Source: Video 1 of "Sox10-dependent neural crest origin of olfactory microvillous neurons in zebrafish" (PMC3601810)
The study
The authors use live confocal imaging of transgenic zebrafish embryos, together with photoconversion lineage tracing, laser ablation and Sox10 knockdown, to ask whether cranial neural crest contributes to the sensory neurons of the olfactory epithelium.

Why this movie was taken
It is part of the basic description of the olfactory region in living, anaesthetised, unmanipulated embryos. Green is Sox10:eGFP, a reporter used for neural crest cells (not entirely specific; the eGFP is stable and can persist). Red is Ngn1:nRFP, a nuclear reporter for neurogenin1, a proneural gene expressed in neurogenic placodes, including the olfactory one. Yellow means overlap of the two signals in the view. Single panel: a confocal z-stack shown in 3D inside a box with axes in µm, registered in Imaris. About 26.5 to 33 h post-fertilization, 20 min per frame, 21 frames; the printed clock starts at 0 and ends at 6 h 40 min. Scale bar 50 µm. The frames carry no anatomical or orientation labels.

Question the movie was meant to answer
Do the position, shape and brightness of Sox10:eGFP cells, and their overlap with Ngn1:nRFP, change in and around the olfactory epithelium over this period, and if so where and when?

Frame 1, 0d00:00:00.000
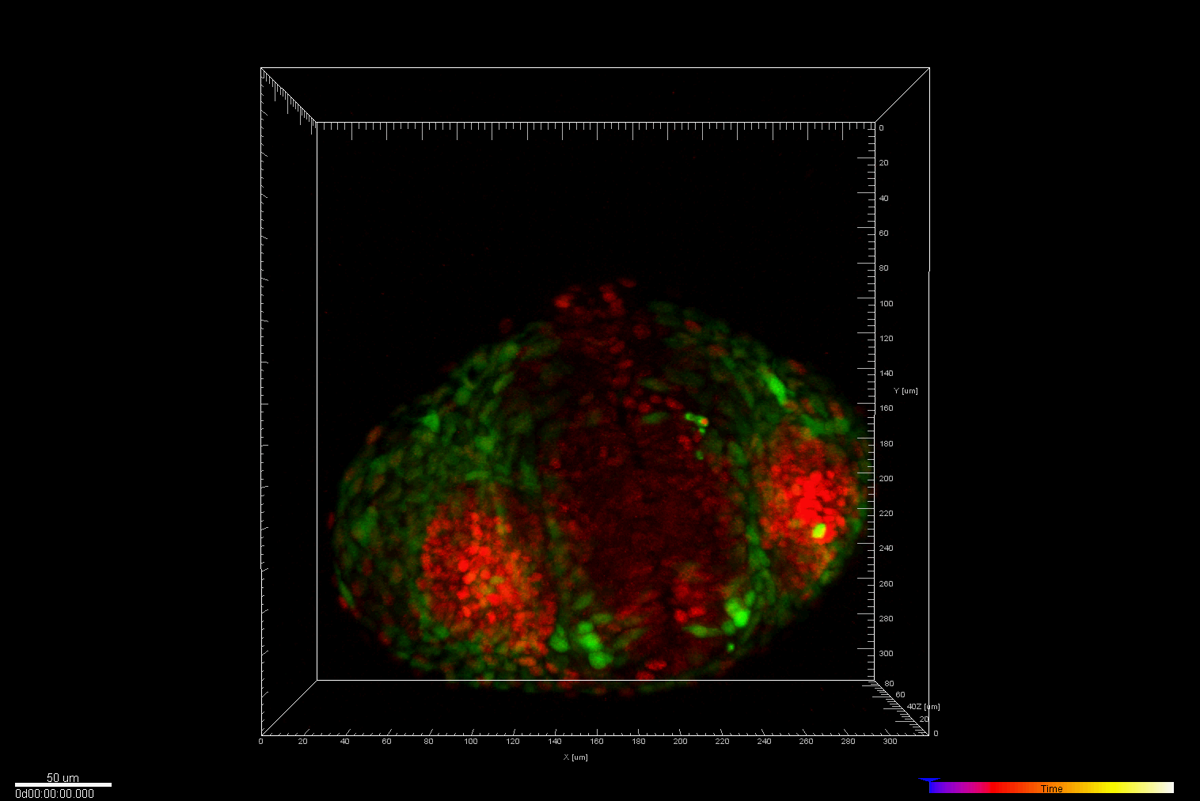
The developing nose of this zebrafish is at the stage when a neurogenic placode and migrating cranial neural crest lie side by side. Each olfactory placode is thickened head ectoderm in which Neurogenin1 commits progenitors to become neurons. Crest cells leave the dorsal neural tube, migrate around the eye and brain into the frontonasal region, and are known to give rise to skeletal tissue, pigment cells and glia. The study asks whether some of them also enter the epithelium and become sensory neurons.

At about 26.5 h, both placodes are already strongly neurogenic, with Ngn1:nRFP nuclei packed into two compact domains. They flank a dimmer Ngn1:nRFP-labelled midline territory, probably the forebrain in a roughly frontal view. Sox10:eGFP cells largely surround the placodes, as a sheet on their outer sides and as narrow streams of elongated cells between placode and brain, a shape that suits migration but doesn't prove it. The brightest, rounder cells gather at one end of each stream, beside the placode's medial edge.

Inside the placodes overlap is sparse: a few mixed-signal cells and one intense spot. That spot could be a cell expressing both reporters, cells stacked in depth, or a dying cell. Stable eGFP also means that signal may record past rather than current Sox10 expression.

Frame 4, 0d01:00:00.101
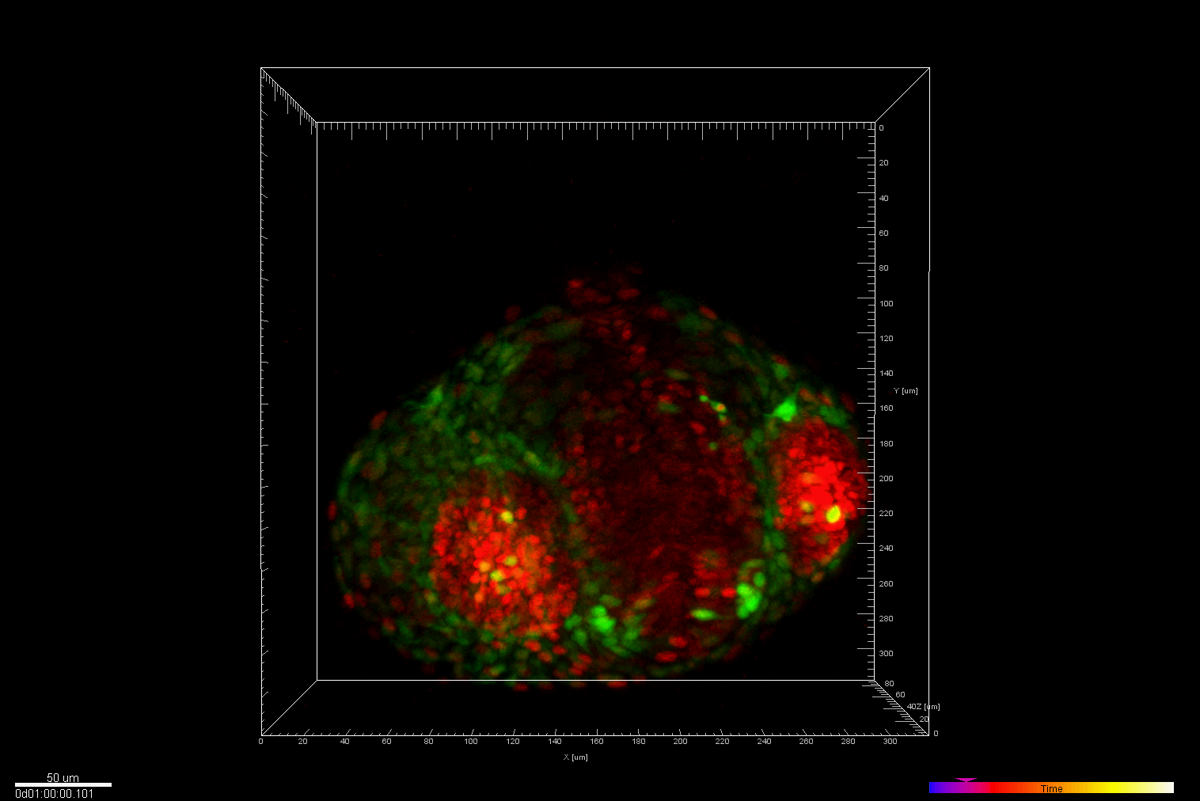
Both placodes now contain more cells clearly carrying both reporters, while the crest around them stays largely in place. In the larger placode, a few cells that were faint at the start hold their places among the Ngn1:nRFP nuclei and roughly double their Sox10:eGFP signal over the hour, while the placode around them gains none. In the smaller one, fainter mixed-signal cells emerge near the intense spot. That spot holds its place among its neighbours throughout, which makes a chance stack of moving cells or a rapidly fragmenting dying cell less likely.

The cells brighten where they sit, which suits reporter accumulation in residents. The uppermost one lies on a thin Sox10:eGFP strand running down from the rim, so it is the best candidate for a late entrant, yet it shifts only a few micrometres relative to the others. Entry along the line of sight would not show in this projection, so origin remains open.

At the smaller placode's edge, what appears to be one bright, elongated Sox10:eGFP cell closes on the placode by roughly 20 µm and becomes broader and angular, consistent with active crawling. It remains outside. The medial clusters rearrange only slightly.

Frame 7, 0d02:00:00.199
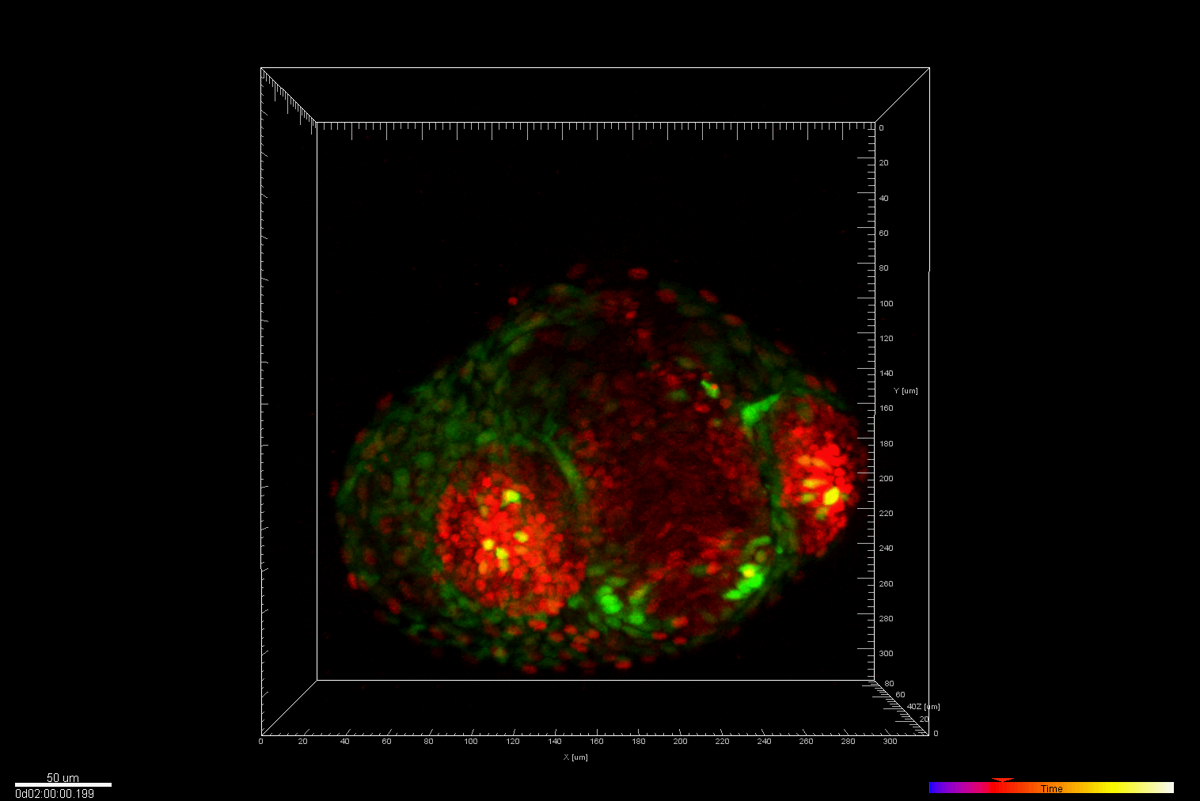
Cells carrying both reporters are becoming established in both placodes. In the larger one, about nine Sox10:eGFP cells, four or five of them bright, keep their relative positions among the Ngn1:nRFP nuclei and stand out more each frame. In the smaller one, several mixed-signal cells brighten and look elongated, roughly parallel to one another. That would suit cells spanning a pseudostratified epithelium, perhaps early neurons, but no axon or dendrite is clearly resolved. Again, no cell visibly crosses the rim.

The crest outside is more mobile. The bright edge cell did not continue into the smaller placode: it stretches and shifts roughly 15 µm toward the brain, at the mouth of the cleft. Beside the larger placode, a rounded Sox10:eGFP cell lengthens into a strand along the brain-facing border, probably migrating through the cleft.

In the smaller placode's medial cluster, an outlying cell draws in and a mixed-signal spot appears at about 1 h 20 min and persists. This could be Ngn1 activation near the placode edge, or a neighbouring Ngn1:nRFP nucleus overlapping in depth.

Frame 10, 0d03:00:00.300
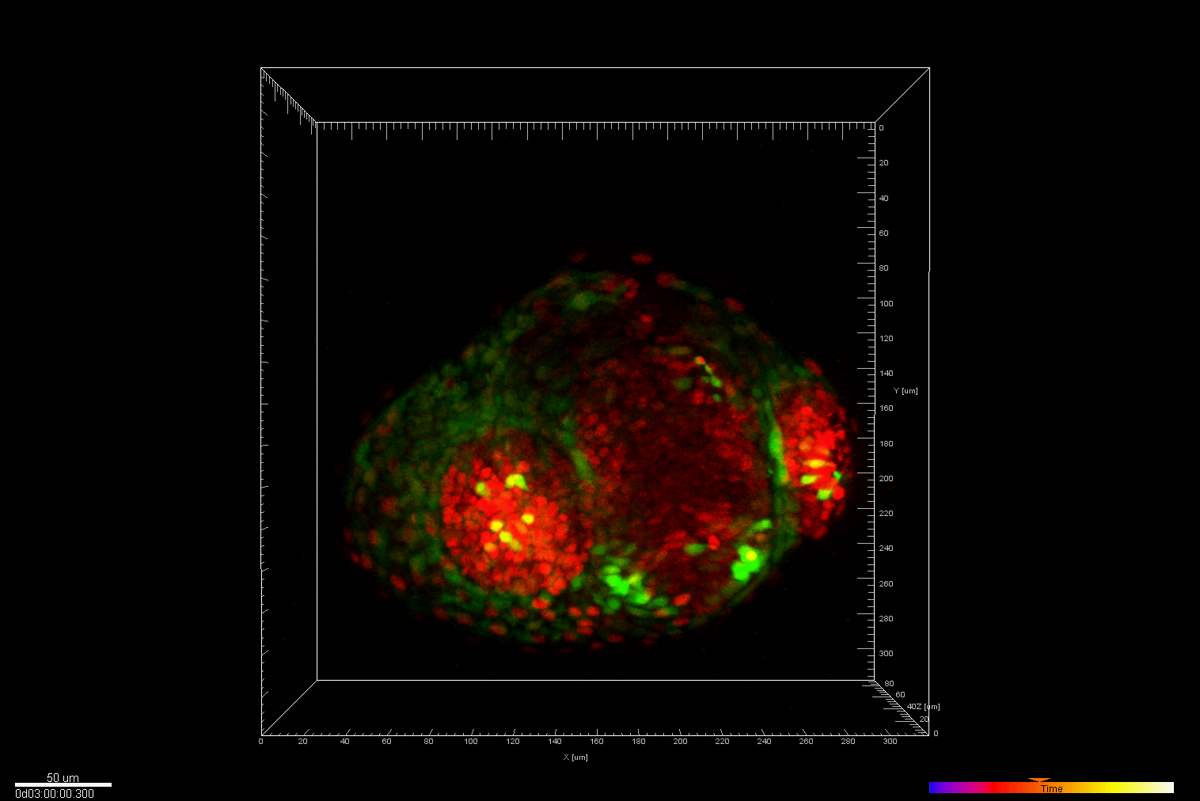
A crest cell now enters the cleft between the smaller placode and the brain. The bright Sox10:eGFP cell at its mouth stays angular until about 2 h 20 min, extends a tapered end inward by 2 h 40 min, then becomes a slender body roughly 25 µm further in. Protrusion followed by body advance suggests crawling, with the narrow space probably guiding it along the placode rather than into it.

Double-labelled cells in the smaller placode take on teardrop shapes, their narrow ends pointing away from the brain, as expected of young neurons reaching toward the outer surface. The intense spot loses most of its eGFP within 40 minutes while its neighbours hold theirs, leaving a thin streak and a speck at the outer edge. Head rotation would not single out one cell; death, a change of depth or separation of overlapping cells could.

In the larger placode, another cell gains Sox10:eGFP beside the upper pair. From 2 h 40 min a faint thin fibre also runs from near the double-labelled cells to the cleft, perhaps an early axon or a crest protrusion. Over the brain, a beaded Sox10:eGFP body, compact at 2 h 20 min, spreads again into the chain of pieces it formed in the first hour. No entry is visible.

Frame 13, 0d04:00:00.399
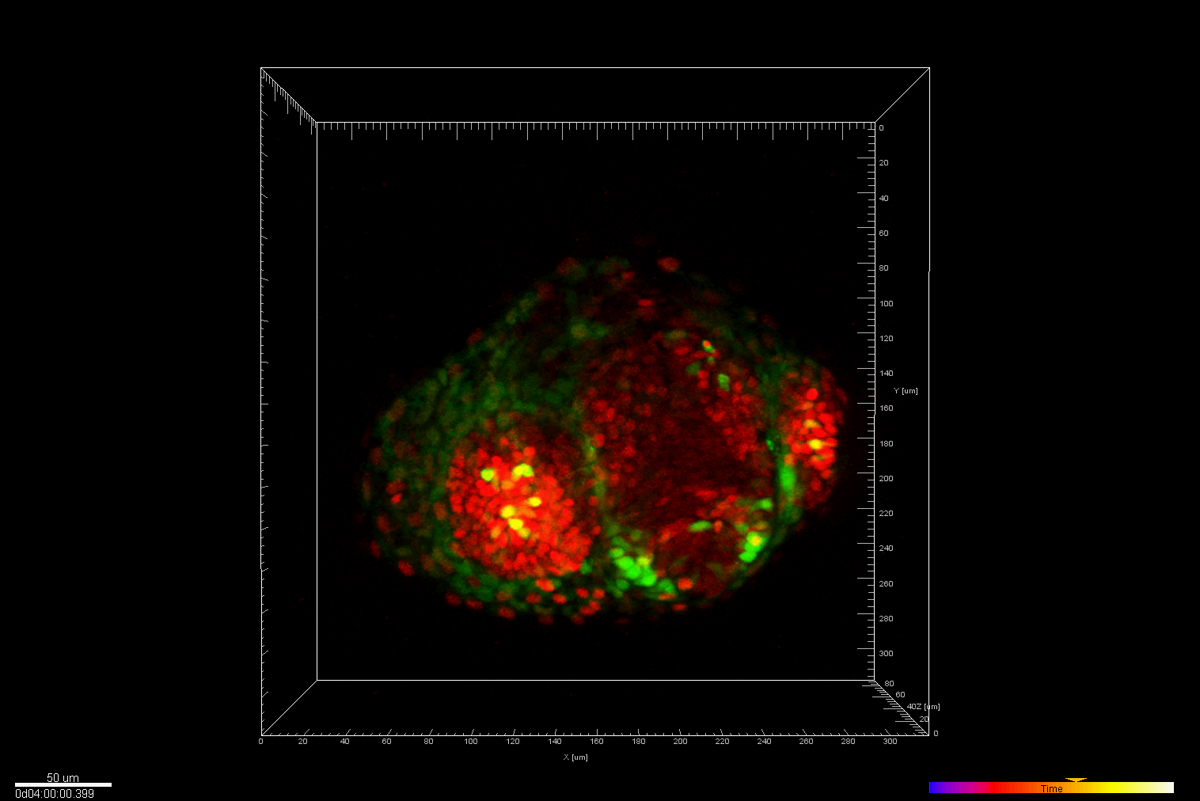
Double-labelled cells in the larger placode begin to look like neurons. About a dozen are now visible in an unchanged arrangement, so they behave as residents rather than migrants, and from about 3 h 40 min several are teardrops with narrow ends pointing inward. The thin Sox10:eGFP fibre between this group and the cleft is now plain, spanning roughly 25 µm, and by 4 h another faint fibre meets it at the cleft. In zebrafish, olfactory axons leave the placode from 22–24 h through one restricted exit point (PMC11666240), so these are probably axons, though a crest cell lies at the meeting point and could be the source.

In the opposite cleft, the crest cell advances roughly 20 µm by 3 h 20 min, then stalls as a shorter, broader spindle, without entering the epithelium. Neighbours or adhesion may slow it. Both medial clusters form narrower, oblique bands, through packing along the placode-brain border or a turning head.

In the smaller placode, the remaining double-labelled cells stay tapered, but fewer are visible and the eGFP-rich outer ones vanish. The placode and head outline also shrink in view, so rotation or drift out of the stack probably contributes. Again, no entry is visible.

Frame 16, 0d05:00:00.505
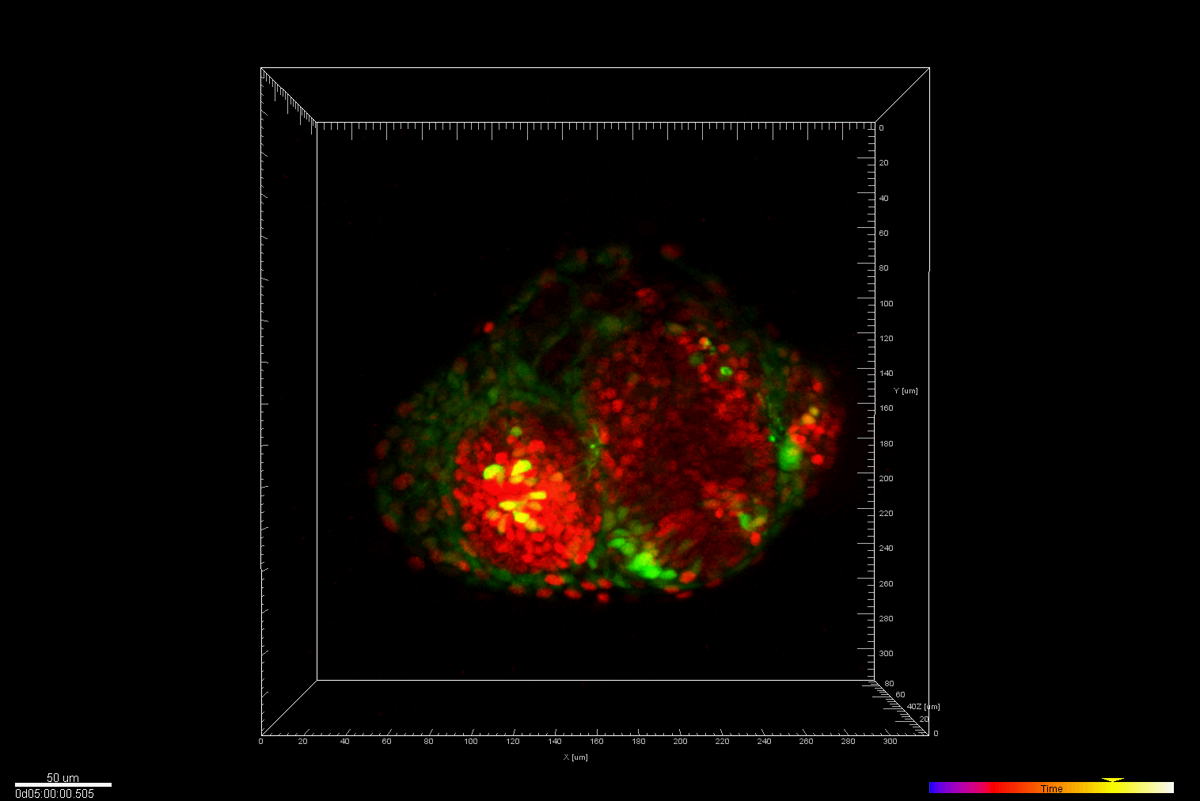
The larger placode is organising into a rosette-like epithelium, and its double-labelled cells take part. They keep their places, but their tapering grows more marked, with narrow ends aimed at a shared centre, and neighbouring Ngn1:nRFP nuclei line up radially too. In zebrafish, rosette cells point their apical tips into a central cavity beneath the future nostril, which opens at 28–34 h (PMC13478634), so these cells are probably polarising in the same way; tilt could enhance the pattern. A weaker Sox10:eGFP cell brightens near the placode's upper edge by 5 h, and another double-labelled cell appears on the fibre to the cleft from 4 h 40 min; where they came from isn't visible.

Where the fibres meet, bright beaded Sox10:eGFP processes now run along the brain border, and similar ones extend in the opposite cleft by 5 h. They resemble axons gathering between placode and brain, but crest processes could look alike.

The crest cell in the opposite cleft makes no further advance. It stays elongated until 4 h 40 min, then is compact beside the smaller placode at 5 h, through retraction, rounding before division or an end-on view. That placode, its medial cluster and the crest around the larger placode all dim, supporting tilt or drift rather than selective cell loss.

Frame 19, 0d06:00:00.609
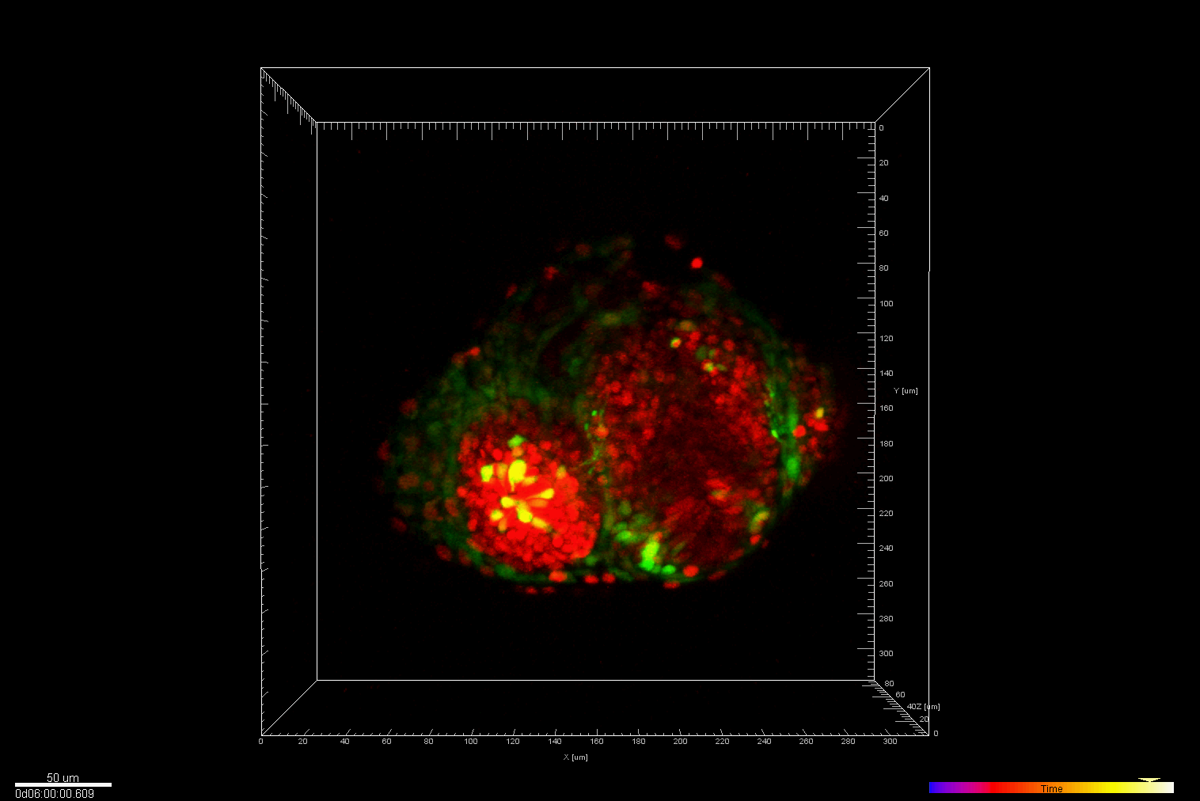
Double-labelled cells in the larger placode are acquiring the polarised form of olfactory neurons. By 6 h several have rounded bodies and narrow necks converging on the same centre; the uppermost bright cell's neck is now plainly visible, strengthening the dendrite interpretation. Because individual cells taper while their arrangement holds, tilt alone is a poor explanation. The cell on the fibre brightens between the rosette and the cleft, and thin neurite-like lines lead from the fibre toward the double-labelled group. Dendrite on one side and probable axon on the other fit an immature sensory neuron, but can't identify its subtype or prove crest origin. The weaker cell at the upper edge persists, and no entry is seen.

In the opposite cleft, the compact crest cell becomes long and two-lobed by 5 h 20 min, and by 5 h 40 min two Sox10:eGFP bodies lie roughly 25 µm apart along the boundary. Rounding, then two lobes, then two bodies suits a division, but a neighbour moving into view is possible, since no mitotic figure is resolved. Beaded processes lengthen beside them on the brain side. The larger placode's medial cluster shrinks and dims at its margins, as the crest around it also fades.

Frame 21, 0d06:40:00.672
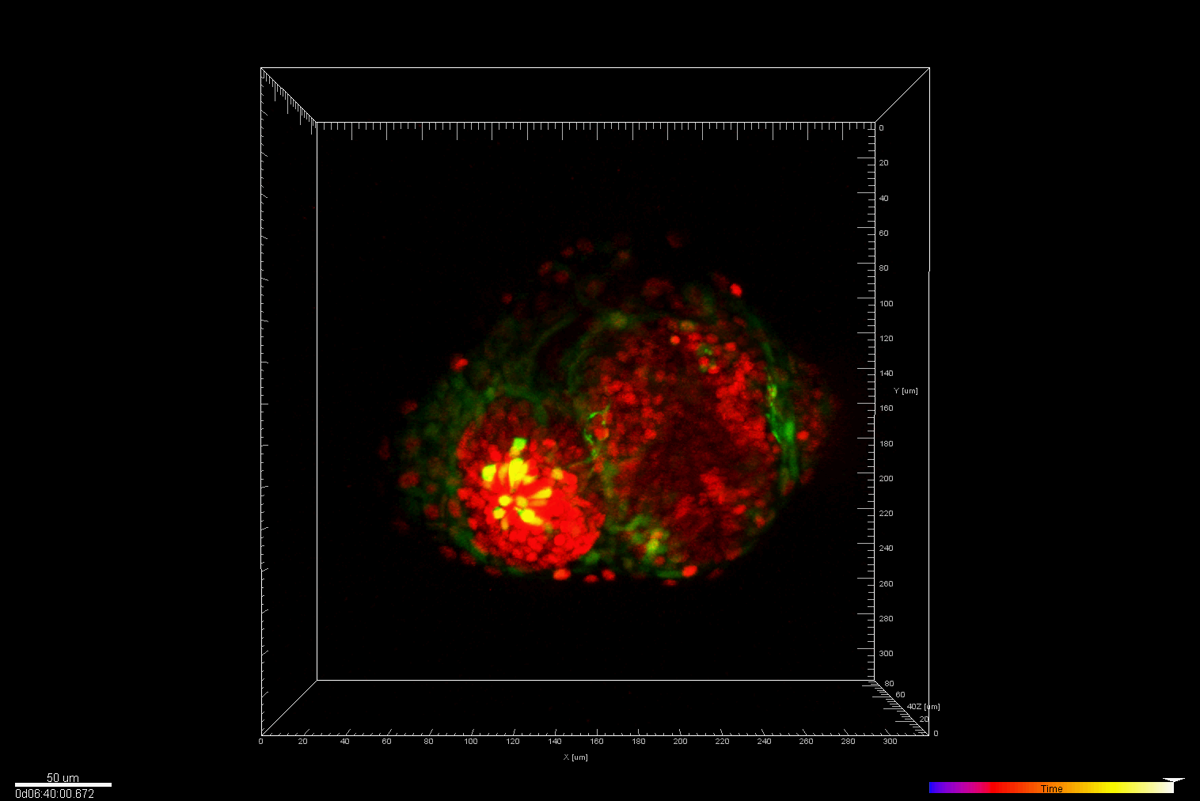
Double-labelled cells in the larger placode keep their polarised, rosette-like arrangement to about 33 h, with cell bodies set outward and necks pointing to a shared centre. They stay bright and the weaker cell at the upper edge brightens, so these are lasting residents, probably immature sensory neurons. Across the movie, overlap arises by cells brightening inside the epithelium and then tapering. No cell was seen crossing in, though entry in depth would be hidden, so origin must rest on lineage tracing. Other backtracking work found that Sox10:eGFP olfactory neurons come from preplacodal ectoderm and called this reporter's expression there ectopic (PMC5749950).

The fibre from this placode to the cleft persists and is brighter, and beyond it the beaded Sox10:eGFP processes spread into thin branches around a Ngn1:nRFP nucleus at the brain border. A separate faint strand reaches over the brain by 6 h 40 min. Known olfactory axons bundle here and begin to separate at about 32 h (PMC11666240), so axons are likely, although crest or glial protrusions remain possible.

The larger placode's medial cluster, already dimming, loses most of its remaining bright area within 40 minutes, while the smaller placode's last mixed-signal cell disappears. Stable eGFP makes switch-off unlikely at this speed; tilt or drift is likelier, though migration deeper is possible.

